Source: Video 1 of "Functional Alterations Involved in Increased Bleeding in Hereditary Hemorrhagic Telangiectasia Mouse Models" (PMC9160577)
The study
The authors compare steps of hemostasis in mice with one working copy of endoglin (Eng+/-, HHT-1 model) or Alk1 (Alk1+/-, HHT-2 model) and in wild-type littermates.

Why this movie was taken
It belongs to a microfluidic platelet adhesion assay. The channel is coated with a monolayer of mouse lung endothelial cells. Washed human platelets from healthy donors, stained with calcein (green), were perfused in and left for 10 min without flow with the integrin activator CXCL12, then exposed to flow at 2 dynes/cm2 for 2 min. The endothelial cells are not labelled. Videos 1 and 2 are cited for the Eng+/+ and Eng+/- comparison; from the order, this is probably Eng+/+ (wild type), but the file has no caption or genotype label. Single-panel fluorescence microscopy; the printed clock runs from 0:12:13 to 0:14:15 (read as h:min:s, about 2 min, roughly one distinct frame per second). No scale bar is given.

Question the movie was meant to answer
How do platelets resting on this endothelial monolayer behave when flow is applied, and do any remain attached?

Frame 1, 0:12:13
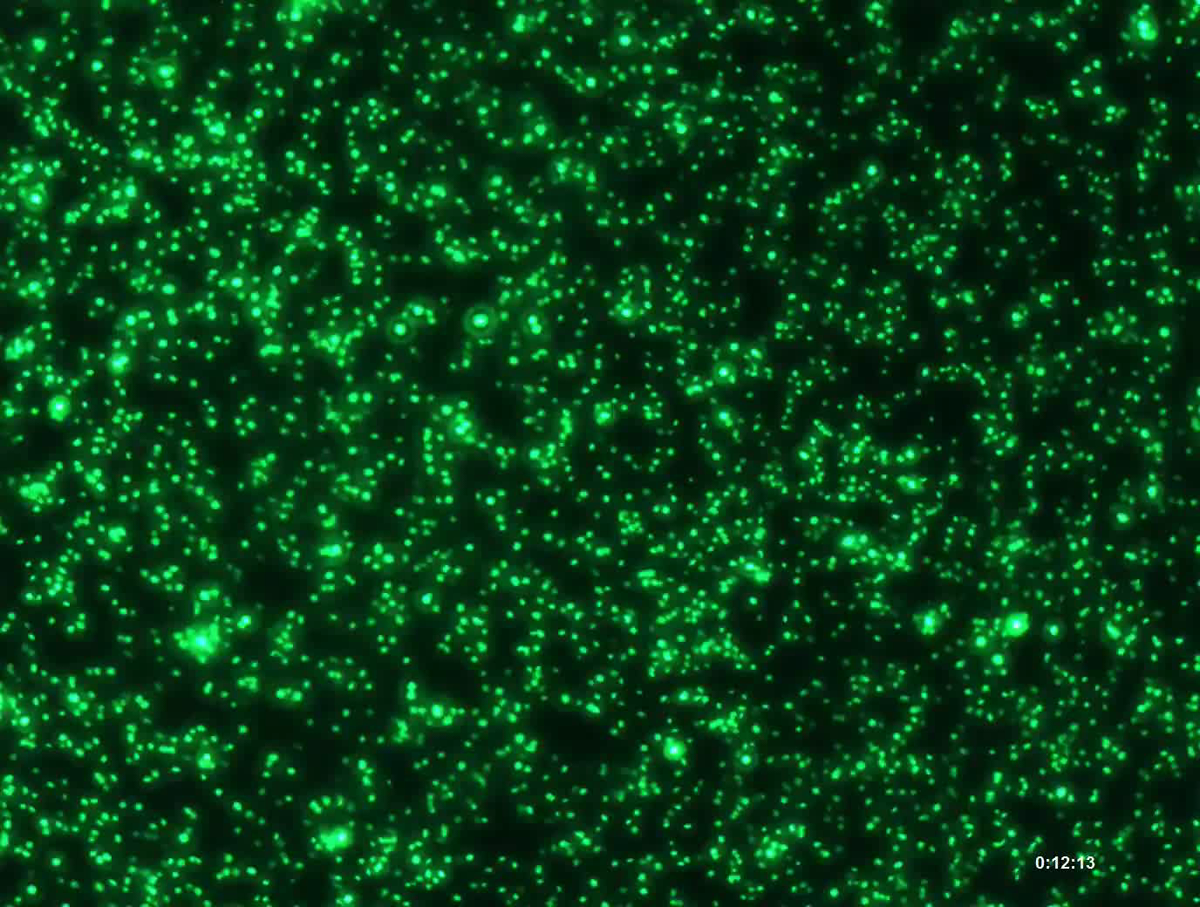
Calcein-loaded human platelets lie across an unlabelled monolayer of mouse lung endothelial cells. Healthy endothelium normally keeps platelets off, through its glycocalyx and the release of nitric oxide and prostacyclin. Here CXCL12, known to signal through platelet CXCR4, is used to switch integrins such as αIIbβ3 toward their high-affinity state. Endothelial endoglin has been proposed as one integrin partner, so losing one copy could weaken attachment. Flow at 2 dynes/cm², a low, vein-like shear stress, will test whether the contacts formed during the 10 min rest can bear load.

At this moment the platelets appear settled and not yet swept away: thousands appear as compact, round points rather than streaks, densely covering the field. Their bright calcein shows they are intact, since leaky platelets lose the dye. Most sit singly or in loose groups, with a few larger bright clumps that are probably small aggregates, so widespread aggregation has not occurred. Curved rows around platelet-poor patches may reflect platelets settling in the valleys between bulging endothelial cell bodies, though the cells themselves are invisible. One still frame cannot separate platelets held by integrins from those merely resting under gravity; flow will do that.

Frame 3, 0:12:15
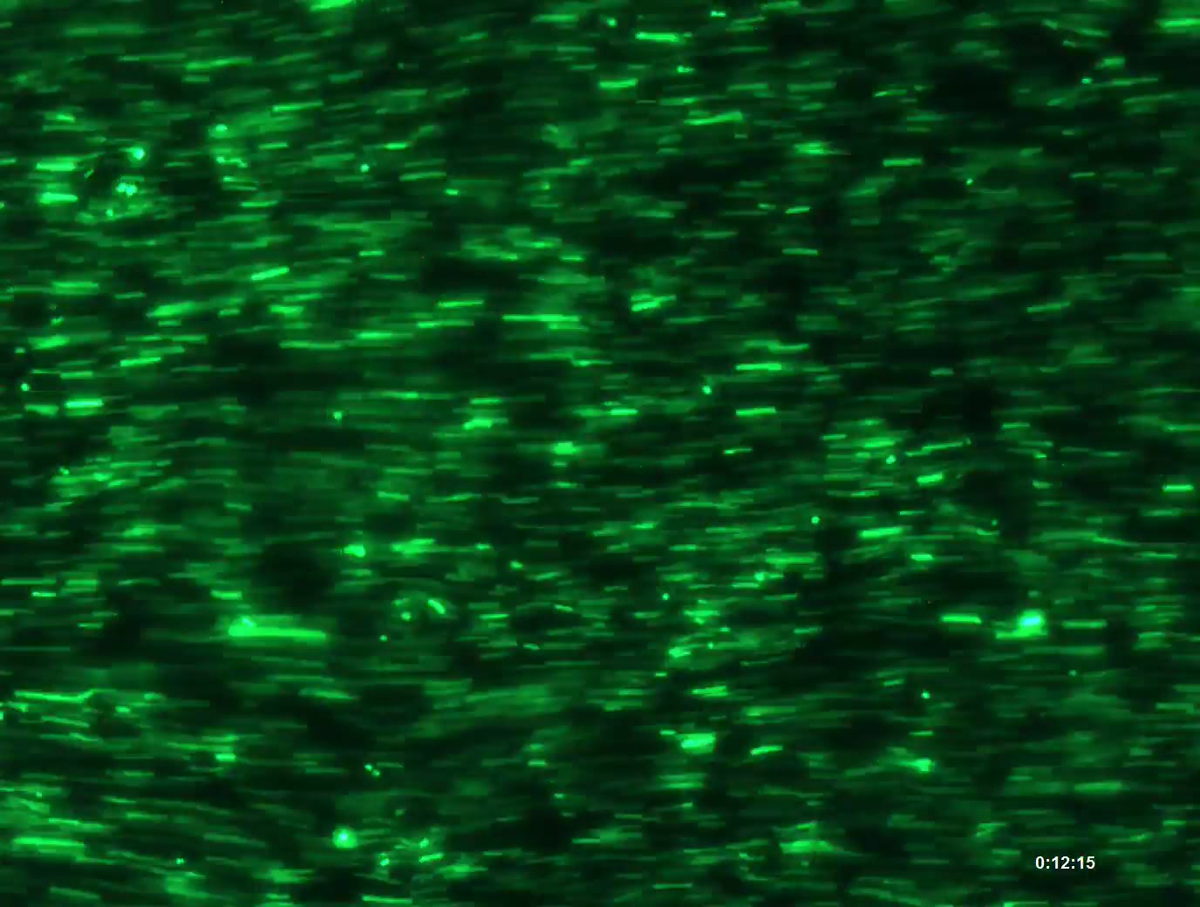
Flow has now reached the platelets, and most of them let go of the endothelium within about a second. Even before that their hold looked loose: between 0:12:13 and 0:12:14 nearly the whole layer slid together by almost one platelet diameter against the direction of the later streaming, while a few platelets among them did not move at all. A sheet that slides over the monolayer while its neighbours stay fixed was resting under gravity or held by weak contacts. At 0:12:15 most platelets are streaks aligned along the channel, each smeared by the platelet's travel during the exposure, which also explains the dimmer calcein. At 2 dynes/cm², drag on one platelet is roughly several piconewtons, which even a few firm integrin bonds should withstand.

A small minority remain sharp round points, and they include platelets that had stayed fixed while the layer slid. These were therefore already anchored, probably by activated integrins, before the flow came on. Some bright clumps also stay compact near their earlier places, while others smear. Streak lengths vary, perhaps because platelets nearer the wall move more slowly or bind briefly.

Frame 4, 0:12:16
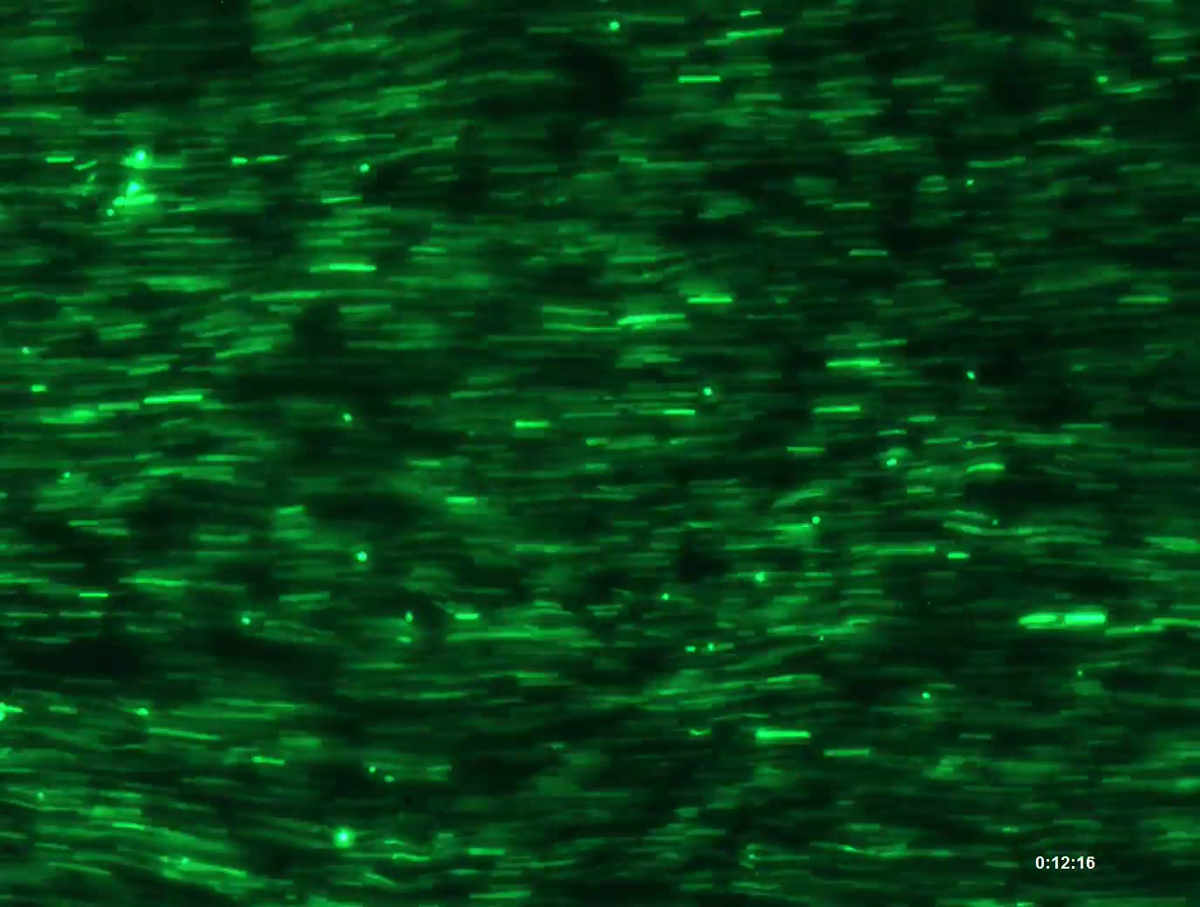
The flow is now sorting the platelets by bond strength. Single platelets scattered over the monolayer, and the bright body in the lower left, are still sharp points in the same places as a second ago while others stream past, so their contacts are bearing load. Activated integrins bound to endothelial ligands are the likely anchors, though the calcein cannot show this. A few others seem to have shifted by about one platelet diameter, perhaps creeping as bonds break and re-form or pulling on a short membrane tether.

Most platelets remain in transit, and many streaks are longer than before, so they are probably moving faster as flow builds up or as they lift away from the slow layer at the wall.

Several clumps that looked compact at 0:12:15 have gone from their places, so that compactness did not mean firm attachment. A clump's larger size increases its drag, and if only its lowest platelets touch endothelium, few bonds carry the load. The upper-left cluster persists, slightly rearranged.

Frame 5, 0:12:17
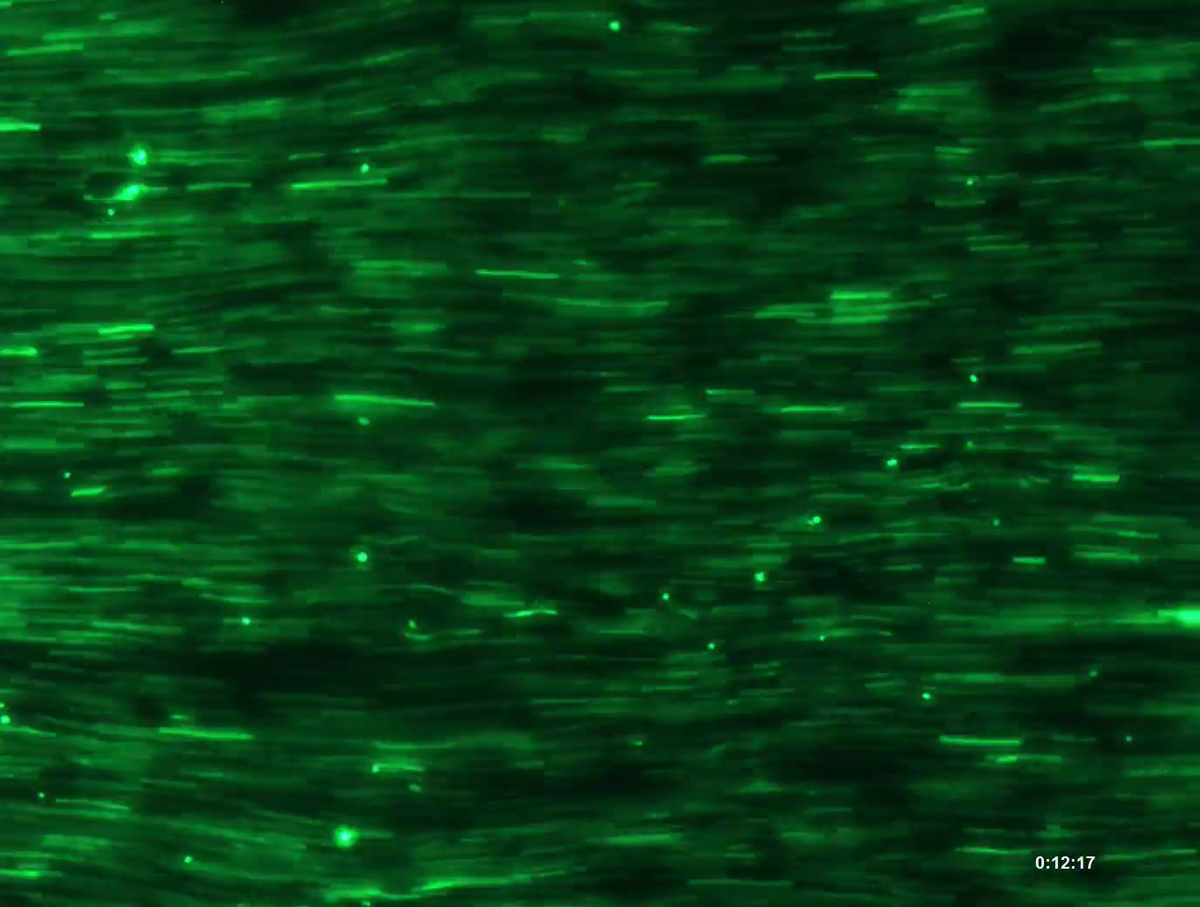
The endothelium is now holding two kinds of platelet: those whose contacts carry the load and those whose contacts are yielding. Around a dozen single platelets, and the bright body in the lower left, have not moved for another second, although passing platelets draw longer streaks and so are probably moving faster. This strengthens the case for real anchorage over gravity, probably by several integrin bonds sharing the drag.

Other contacts are giving way. One platelet left of centre sits one or two diameters further right, as do a couple of others. These shifts share a direction, suggesting that flow runs left to right and that these platelets slip, or release and are caught again. Near the centre, a formerly round platelet is replaced by a streak starting at its old position, as if its last bonds broke during the exposure. Such delayed loss fits bonds with force-dependent lifetimes.

The upper-left cluster keeps its two bright cores but has shed looser material around them.

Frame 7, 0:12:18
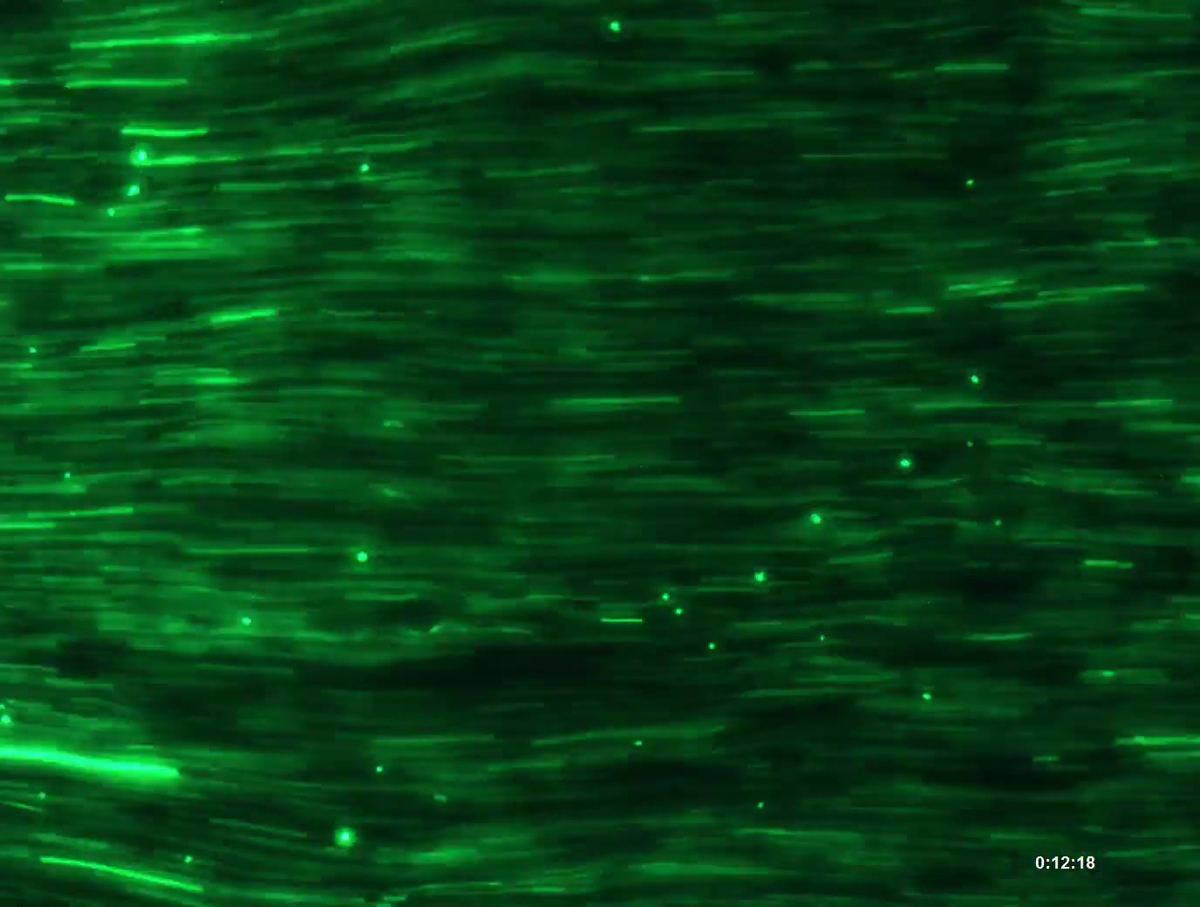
The monolayer's firm anchors hold for another second while the weaker contacts keep failing. Most single round platelets, and the bright body in the lower left, stay in place as neighbours stream past, so their bonds are probably numerous enough to share the drag or are re-forming as fast as they break. One platelet right of centre has moved about two diameters downstream but is round again, consistent with slipping or brief release and recapture. A platelet left of centre has disappeared, leaving only a short smear just downstream, and the one below it with a curled trace is also gone from its place.

Traffic runs the other way too. A sharp point now sits beside an anchored platelet near the centre, where only a faint curved streak lay before, and a fainter one has appeared low in the field, right of centre, at a spot that was empty in every earlier frame. This suggests that moving platelets can still be caught, though one frame cannot show that they will stay.

The lower part of the upper-left cluster has lost its elongated edge and is now compact. A very bright, long streak at the left edge is probably an aggregate in transit, cohering without being held by endothelium.

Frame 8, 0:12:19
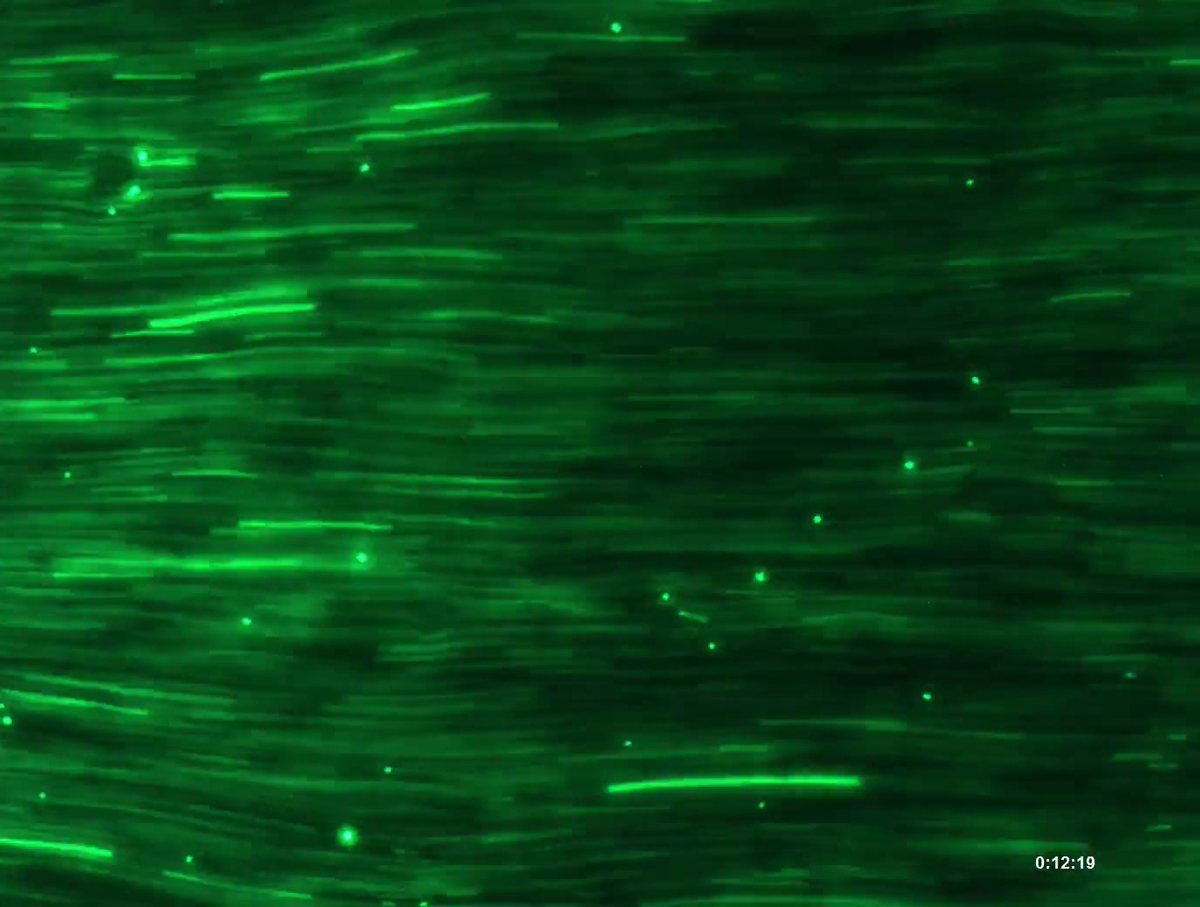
The endothelium's strongest contacts keep holding while a few marginal ones slip or break, so loss is now slow compared with the first second. Most anchored platelets, the two bright cores of the upper-left cluster and the bright body in the lower left are unmoved, even with bright, probably aggregated platelets streaming past. The faint point that appeared low in the field a second ago is still there.

Near the centre, the lower of two neighbouring platelets is now a short streak running downstream from its old position, so it was probably released or dragged during the exposure. If it was the one apparently caught at 0:12:18, that capture was brief. Two faint points on the right are gone. A platelet in the lower left sits about one diameter downstream but is round again, consistent with bonds breaking and re-forming or a stretching tether.

At lower centre, a slightly elongated platelet now lies one to two diameters upstream of where it was a second ago. Drag cannot push a platelet upstream, so it may be pulled back by a stretched tether or by its own contraction. Loss of one platelet and capture of another at nearly the same height would look similar over a single step.

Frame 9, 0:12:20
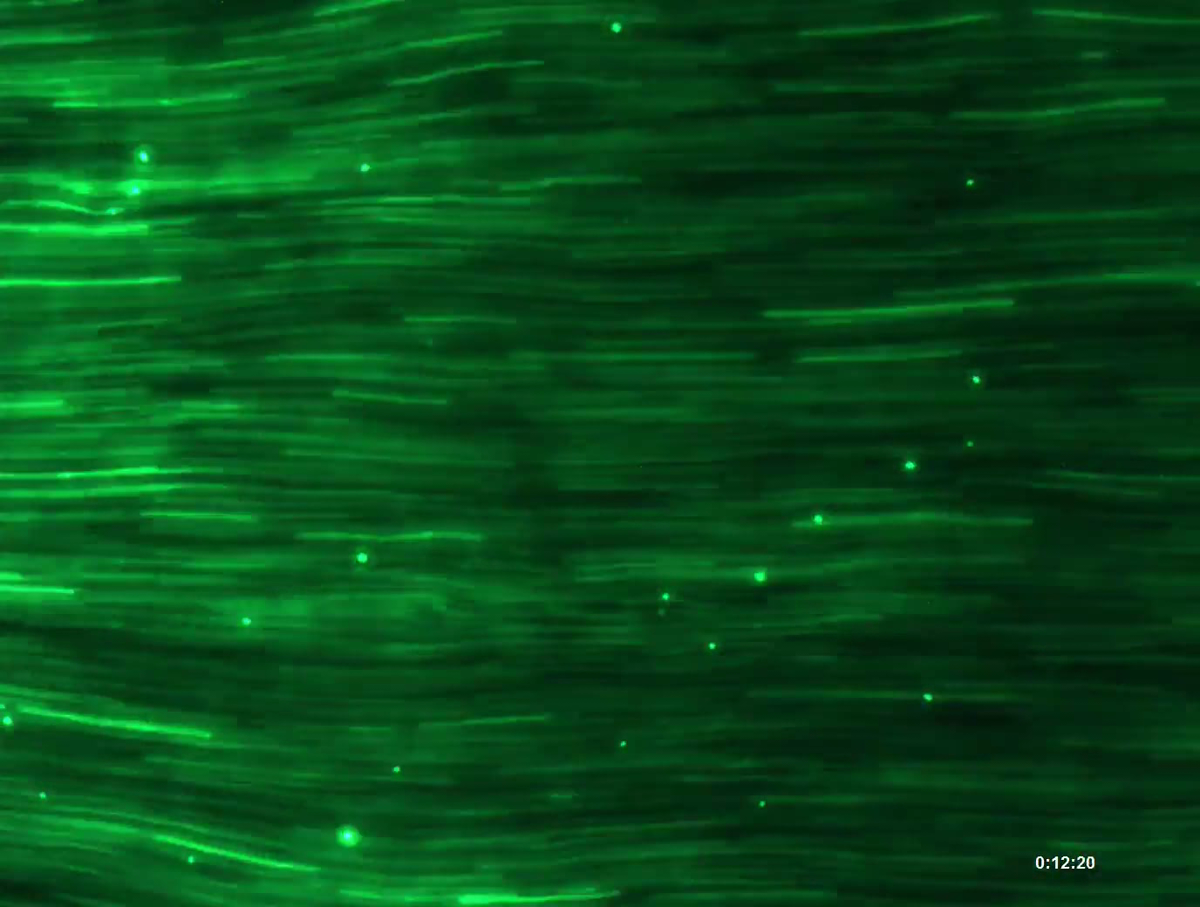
The monolayer's strong anchors are holding, and loss has slowed to a few platelets per second. Nearly all the single platelets, the cluster cores at upper left and the bright body at lower left keep their places while fresh streaks pour in from upstream. The attached population is therefore now being selected mainly by bond lifetime. The platelet slipping near the centre is gone, along with a few faint ones. A lower-left platelet has moved about one diameter further downstream, a second step that supports creep or a lengthening tether.

The lower-centre platelet has again moved upstream, by a shorter step, and has become rounder. Shrinking steps and rounding up fit one platelet being reeled in by an elastic tether or its own contraction, rather than a series of replacements.

Beside an anchored platelet near the centre, a dim point now lies where nothing was seen before. It could be a small platelet caught from the flow or a fragment left by the one just torn away there; it must persist to count. A wavy streak dips down to the lowest platelet of the upper-left cluster, so passing platelets are probably steered around this obstacle or briefly contact it, but no new attachment is evident there.

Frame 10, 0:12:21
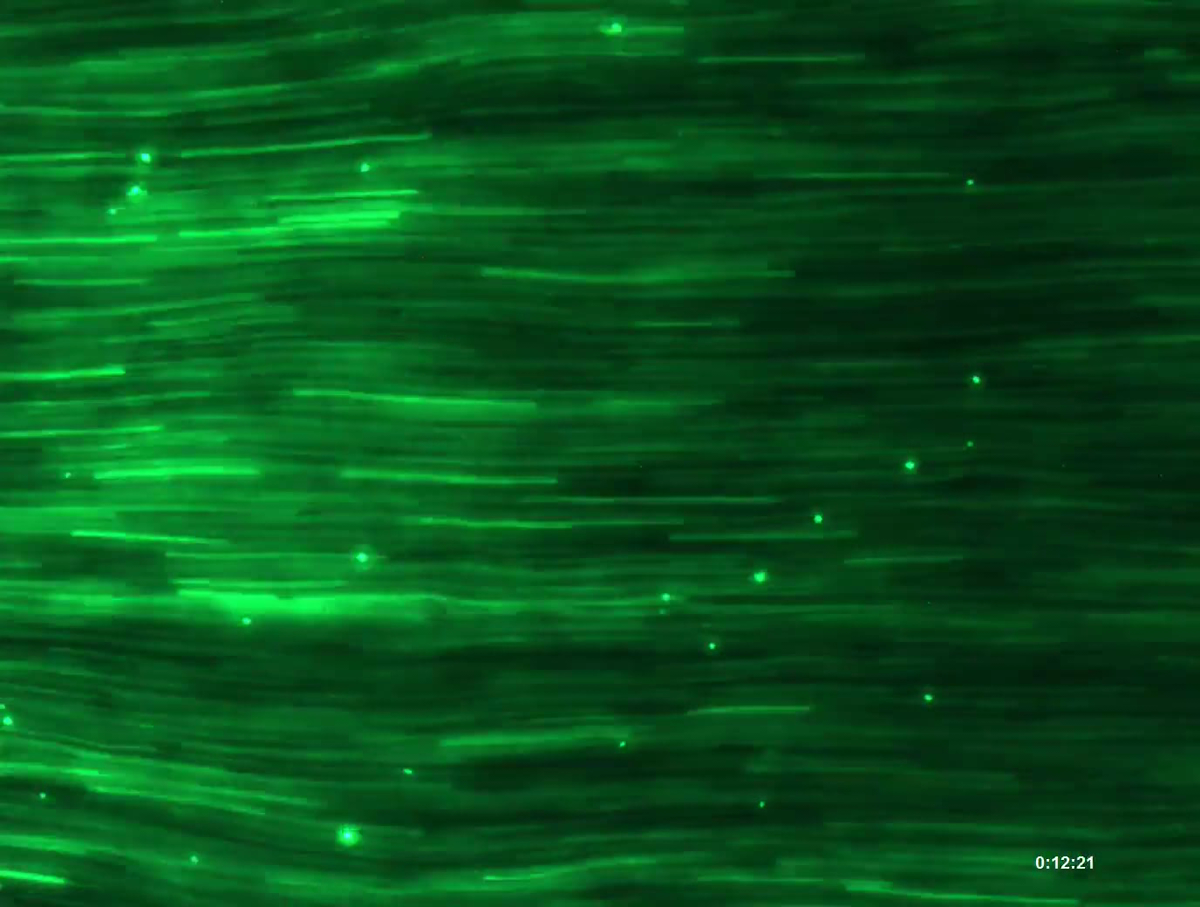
The surviving contacts between platelets and endothelium have reached a near-plateau: I can match every sharp point from a second ago to one now, the first interval with no clear loss. The weakly held platelets have probably been stripped off already, leaving those with enough integrin bonds to outlast steady drag, though one second is too short to call it stable.

One small lower-left platelet has shifted a further one to two diameters downstream and is still round, again fitting slip and rebinding or a lengthening tether. The lower-centre platelet that had been moving upstream has nearly stopped, as an elastic recoil would. The lowest platelet of the upper-left cluster kept its place after the wavy streak passed over it, so that encounter neither dislodged it nor visibly added a neighbour.

A small point near the left edge stands clear again after being covered by a streak at 0:12:20. It was already at this spot from 0:12:17 to 0:12:19, so it was masked and is not a new capture. The dim point beside the anchored platelet near the centre is still there and may be the only fresh arrival. Many platelets still stream past, so capture from flow is rare at best.

